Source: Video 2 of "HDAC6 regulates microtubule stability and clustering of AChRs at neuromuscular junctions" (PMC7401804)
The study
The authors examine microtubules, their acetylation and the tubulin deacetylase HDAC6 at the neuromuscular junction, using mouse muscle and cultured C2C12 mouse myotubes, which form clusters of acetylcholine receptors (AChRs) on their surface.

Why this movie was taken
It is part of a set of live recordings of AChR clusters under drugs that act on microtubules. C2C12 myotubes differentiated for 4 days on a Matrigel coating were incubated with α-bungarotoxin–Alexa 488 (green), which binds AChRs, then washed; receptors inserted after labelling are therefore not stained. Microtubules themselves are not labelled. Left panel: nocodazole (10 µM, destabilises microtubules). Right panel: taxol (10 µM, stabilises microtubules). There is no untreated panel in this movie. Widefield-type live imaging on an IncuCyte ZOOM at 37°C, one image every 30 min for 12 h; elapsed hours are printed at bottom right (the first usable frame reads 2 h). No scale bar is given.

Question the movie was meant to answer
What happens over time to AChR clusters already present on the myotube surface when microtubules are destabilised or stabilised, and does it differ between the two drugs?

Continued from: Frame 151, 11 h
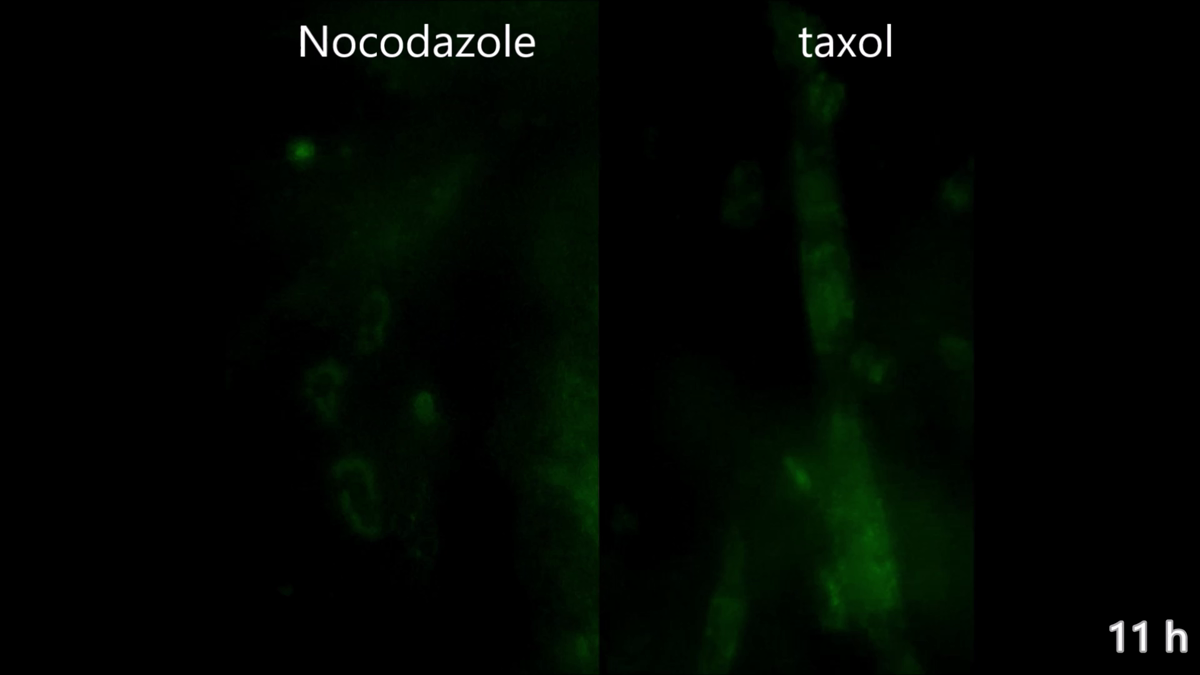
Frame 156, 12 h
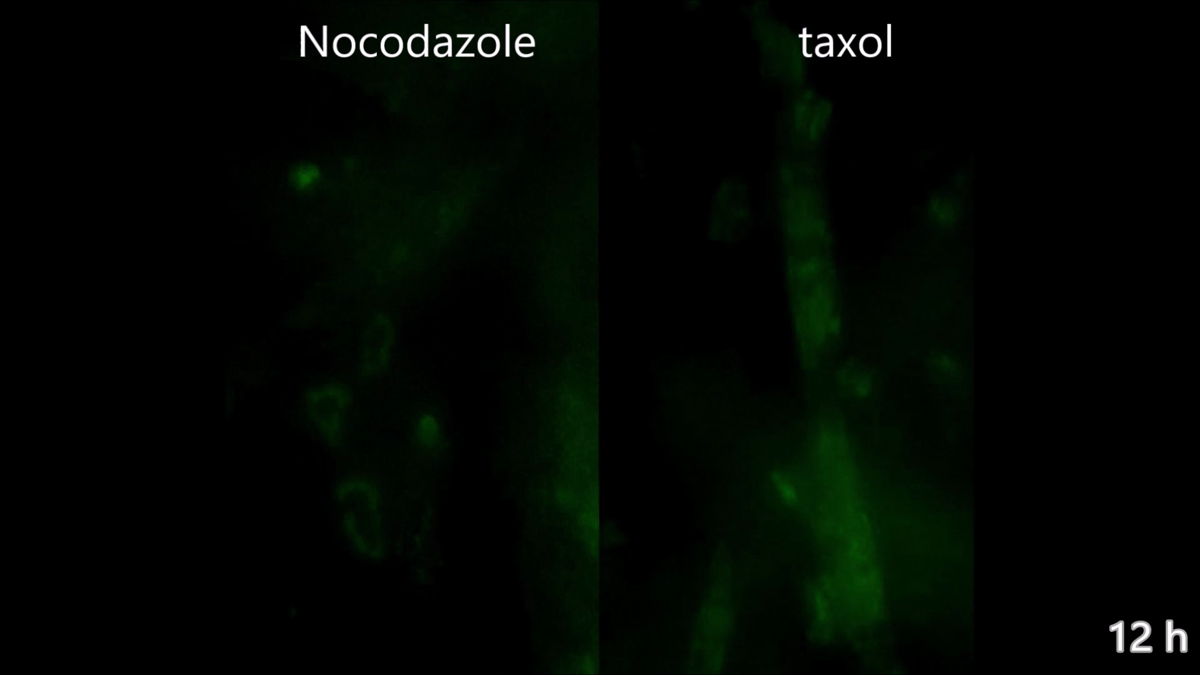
The myotubes still anchor their labelled receptors in the established clusters as the clock reaches 12 h, so the scaffold outlasts the whole recording under both drugs, with local exceptions. In nocodazole, the three rings and the compact plaque are carried along together, with their spacing and receptor-poor centres intact. The largest ring is brightest along its upper arc; its rim remains weak on the flank facing the lacy mesh, and the mesh persists well outside the ring. Receptors lost from that flank may have entered the mesh, although a labelled edge of another cell could look the same.

In taxol, the clusters keep their order and the bar-like one persists. The lowest loses its beaded look as the adjoining myotube becomes dimmer and less granular, so my suggestion of receptors accumulating in endosomes there now looks less likely than a change in focus. The middle cluster still lacks its early loop.

Rapsyn and cortical actin probably hold existing receptors without normal microtubule dynamics, while some dimming may reflect turnover or bleaching. Each drug is seen in one field, so the unequal loss of cluster outline cannot be assigned to treatment, and without a label for new receptors the movie does not test delivery or new cluster formation.

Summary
C2C12 myotubes gather AChRs into surface clusters that rapsyn, cortical actin and MuSK signalling are known to maintain. Microtubules help deliver receptors. α-Bungarotoxin marked one receptor cohort, so the movie follows its retention or loss, not replacement.

In nocodazole, three rings and a compact plaque keep their spacing and receptor-poor centres from 2 to 12 h. Loss is uneven: the ring farthest from the largest one loses nearly half its contrast, the middle ring and the plaque do not fade, and the largest ring brightens before paling. The largest ring opens on one flank from about 3 h. From 8 h a lacy mesh of label grows from its opposite side, and that rim thins. A small V-shaped patch splits near 3 h; one piece moves away, then stops, and both fade by about 7 to 8 h.

In taxol, clusters also keep their positions. The glowing body of the myotube narrows between about 3 and 6 h, leaving the bar-like cluster and lowest loop at its edge. The middle loop blurs from 6 h and stays a blotch to 12 h. The lowest alternates between arcs and a loop until 6 h, then becomes a zigzag and finally a slim remnant. The bar stays crisp.

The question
Partly answered. Most existing clusters survive 12 h under both drugs (compare 2, 4, 8 and 12 h), so retaining receptors already in place does not visibly require normal microtubule dynamics. In this field the taxol middle and lowest clusters lose more of their outline than the nocodazole rings, and the crisp bar argues against simple defocus.

I cannot assign that difference to the drug. Each panel is one field, and the taxol myotube itself changes shape. A vehicle-treated panel in the companion recording of HDAC6 inhibitors also keeps its clusters to 12 h, with rim contrast falling by roughly a tenth to a third, so fading alone needs no microtubule drug. That recording is not a matched control. Receptor delivery and new clustering are not tested.

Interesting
1. The taxol myotube's flank withdraws by about the length of the bar-like cluster, mostly from 3 to 4 h and complete by 6 h, while the bar stays fixed. The myotube may retract while matrix adhesions hold that membrane, or the bar may belong to a flat neighbour. Taxanes can activate RhoA through GEF-H1 in other cells (PMC13751295). Moderately sure of the shift, unsure of the cause. Test: membrane and laminin-receptor labels with z-stacks, with and without ROCK inhibition.

2. As the taxol myotube narrows, its shaft brightens, and later looks blotchy (8 and 12 h). Thickening explains much of the brightening. Dispersing receptors or endosomes could add to it, and granular label also appears in the vehicle recording. Low confidence in any receptor redistribution. Test: quench or acid-strip surface toxin, and include unlabelled controls.

3. The lacy mesh starts as a strand at 8 h, branches by 9 h and reaches past the end of the largest nocodazole ring by 11 h, while the rim facing it loses about half its signal. Escaped receptors, a membrane protrusion or another cell's edge could explain it. Similar mesh appears near vehicle-treated clusters, so it is probably not specific to nocodazole. Confident that it spreads, unsure what it is. Test: single-receptor tracking with actin and membrane markers.

